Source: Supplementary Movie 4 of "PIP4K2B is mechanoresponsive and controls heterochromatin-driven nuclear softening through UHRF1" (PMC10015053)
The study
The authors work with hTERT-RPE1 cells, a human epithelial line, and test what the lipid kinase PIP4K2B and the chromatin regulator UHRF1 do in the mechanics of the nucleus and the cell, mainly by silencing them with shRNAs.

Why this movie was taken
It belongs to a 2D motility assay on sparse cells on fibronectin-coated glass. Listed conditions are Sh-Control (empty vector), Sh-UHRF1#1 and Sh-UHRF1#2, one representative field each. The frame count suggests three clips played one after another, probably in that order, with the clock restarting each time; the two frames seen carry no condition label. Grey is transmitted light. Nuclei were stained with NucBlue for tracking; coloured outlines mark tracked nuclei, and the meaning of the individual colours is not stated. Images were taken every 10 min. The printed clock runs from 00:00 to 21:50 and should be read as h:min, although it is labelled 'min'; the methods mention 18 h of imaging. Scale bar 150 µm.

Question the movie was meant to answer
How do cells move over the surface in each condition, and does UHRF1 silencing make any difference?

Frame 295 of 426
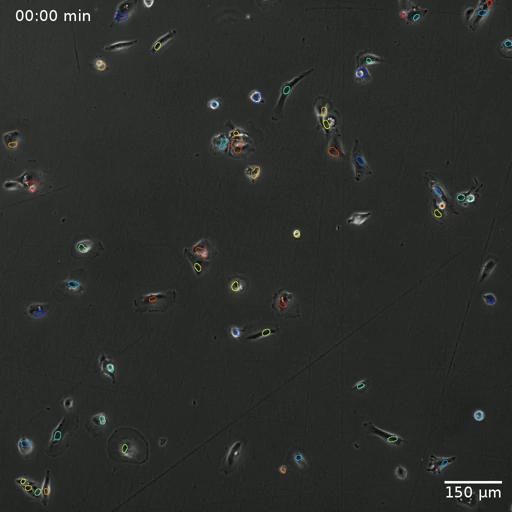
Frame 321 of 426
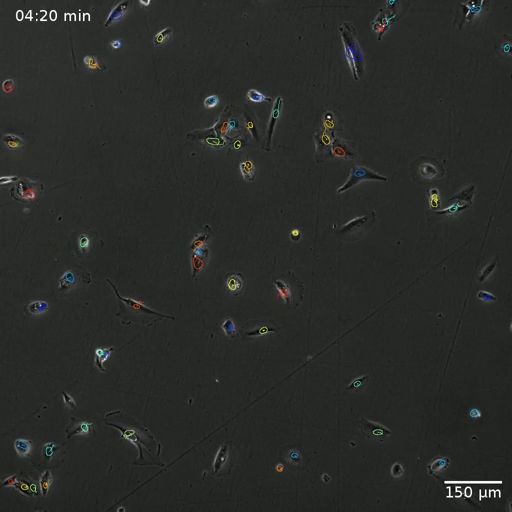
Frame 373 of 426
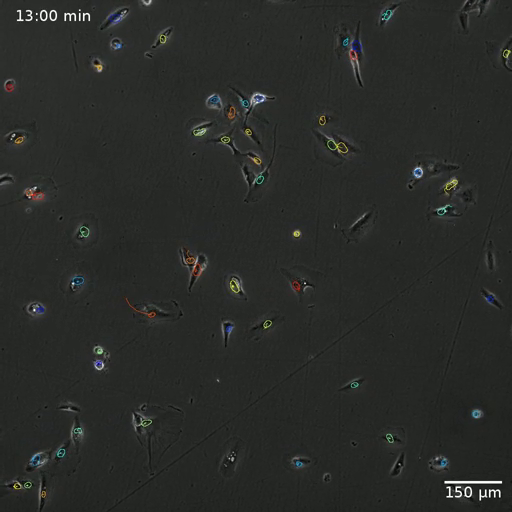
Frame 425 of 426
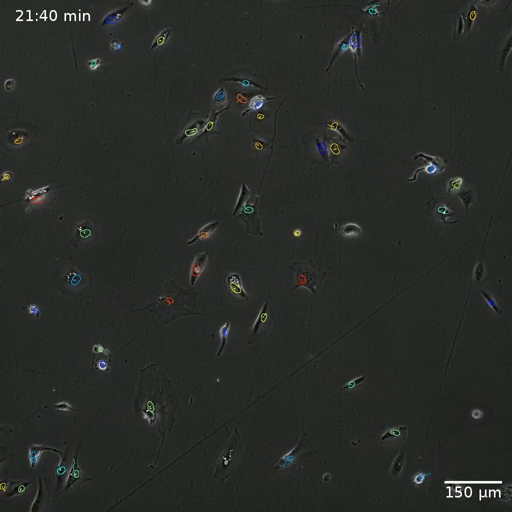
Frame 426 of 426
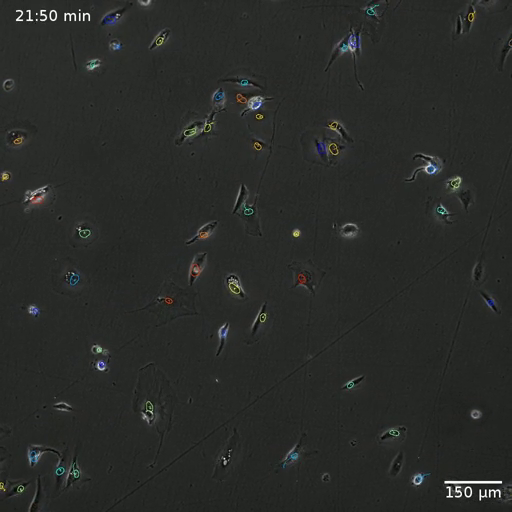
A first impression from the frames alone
A broad, long-lived lamella extends far ahead of a nucleus that barely follows. Seen: the disc breaks symmetry between about 1:20 and 3:30. It keeps a single lamella for most of the clip, reaching more than 100 µm ahead of the nucleus, yet the nucleus moves only some 115 µm in 21:50. Inference: front assembly and symmetry breaking work here, while force transmission, rear release or nucleus-to-actin coupling fails. Other work: SUN1 depletion left attachment intact but impaired adhesion maturation and traction, so a chromatin-LINC-adhesion link is possible.

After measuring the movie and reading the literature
Turning fan cell does not prove nuclear uncoupling
One UHRF1-silenced cell (1 of 1 traced) holds a broad sheet more than 100 µm from its nucleus for many hours, but the sheet swings round by more than 100 degrees and the nucleus travels further than in 28 of 30 other tracks of its field, so the clip cannot show that the nucleus is uncoupled from the front.

What could not be tested comes first. The key comparison, how often such cells occur in control and knockdown, failed: automatic outlining merged the target with a scratch. Nothing in these movies reports actin, adhesions, traction or LINC coupling. All claims below concern one cell.

Near the bottom of the sh-UHRF1#2 clip a flat disc breaks symmetry between about 1:20 and 3:20 and keeps a broad thin lamella to the end. Hand-traced outlines put its edge up to 158 µm from the nucleus and still 103-113 µm away late on. Drift is too small to matter. This part of the first reading holds.

The lamella does not stay ahead in one direction. A south-east fan and a smaller north arc coexist early; later the front is east, then north-east, then north, a turn of more than 100 degrees. The old arm is not withdrawn and stays attached 130-158 µm out.

Whether the nucleus 'barely follows' depends on the standard. Its net shift of about 130 µm is third of 31 near-full-length tracks in its field, and 5 of 5 sampled 5-h displacements exceed the field median. But two of its three longest steps went away from the main fan, only 5 of 10 steps lay within 60 degrees of the body direction, and it moved about 67 µm net in the last 15 h. So following is partial, and the cell is slow by control standards: 5-h medians are 78 µm in control and 17 and 14 µm in the knockdowns, in line with Fig. 5G,H.

Controls point both ways. One giant control cell with long retained arms moved 126 µm net in 18 h, similar to the target, though branched. One control fan cell crossed its field with its nucleus behind the fan. One look-alike under THZ was seen by eye only.

My best reading is a large cell that pivots as its front re-orients while an old arm stays attached (0.55). Working front assembly is seen; poor rear release is consistent; force transmission and nuclear coupling are untested, so the first interpretation is partly supported. The cited SUN1 study involved reduced spreading, unlike this cell. Symmetry breaking, pivoting and travelling lamellipodia are known, and low motility is in the source. Supplementary Figs. 7C and 9 were not viewed. What is left as new is one cell's history, with no frequency attached.

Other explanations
1. Nucleus-to-actin (chromatin-LINC) uncoupling: 0.1, untested. For: 79 µm offset at 9.2 h; early steps away from the fan; about 67 µm net in the last 15.2 h. Against: offset later 24-35 µm (part of this fall is the outline changing and the old arm being left out); third of 31 tracks in its field; SUN1 loss reduced spreading while this cell spreads widely.
2. General adhesion/traction weakness across the field: 0.5 as a contributor, not exclusive of the best explanation. For: low field medians; fewer adhesions after UHRF1 silencing, text of the source. Against: traction was measured only for PIP4K2B silencing, nothing in this cell.
3. Sliding on the coating: 0.1. Against: the arm tip stays fixed for hours. For: the sh fields carry scratches not evident in the control field, so surfaces may differ.
4. Two nuclei or a lobed nucleus: 0.25, undecided. A second pale ring at frames 327 and 340 may be a phase-bright body.
5. Drift or splice artefact: under 0.02.

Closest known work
Nearest opened: PMC10015053 (source, passages): same cells and knockdown, lower speed, persistence, spreading and adhesions. Left as new: only a shape history of one cell.
PMC5705165 (passages): model of symmetry breaking to straight, rotating or pivoting motion, with disc-to-fan keratocytes as background; theory and fast cells.
PMC3914813 (passages): transient and travelling lamellipodia; no knockdown of UHRF1 in what I read.
PMC9157646 (passages): SUN1 depletion, normal attachment, impaired adhesion maturation, traction and spreading; different protein.
PMC3086868 (not opened, abstract): adhesion strength sets keratocyte shape.
PMC6435548 (not opened, abstract): UHRF1 knockdown lowers gastric cancer cell migration.

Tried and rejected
Early trackers missed the target or cut pale outlines; replaced. Phase correlation gave shifts up to 4 px at frames 305-335, not borne out by debris. Tracking across movies returned nothing. Automatic outlining listed no row for the target, which merged with a scratch; masking the scratch still failed, 17,000-44,000 µm2 against 9,000-15,000 by hand. Its counts of cells reaching 90 µm (control 7 of 30, sh#1 8 of 21, sh#2 7 of 24) are therefore not used as evidence either way. My earlier draft said the nucleus follows the fronts; the 5 of 10 step count narrows that to a partial, late following.

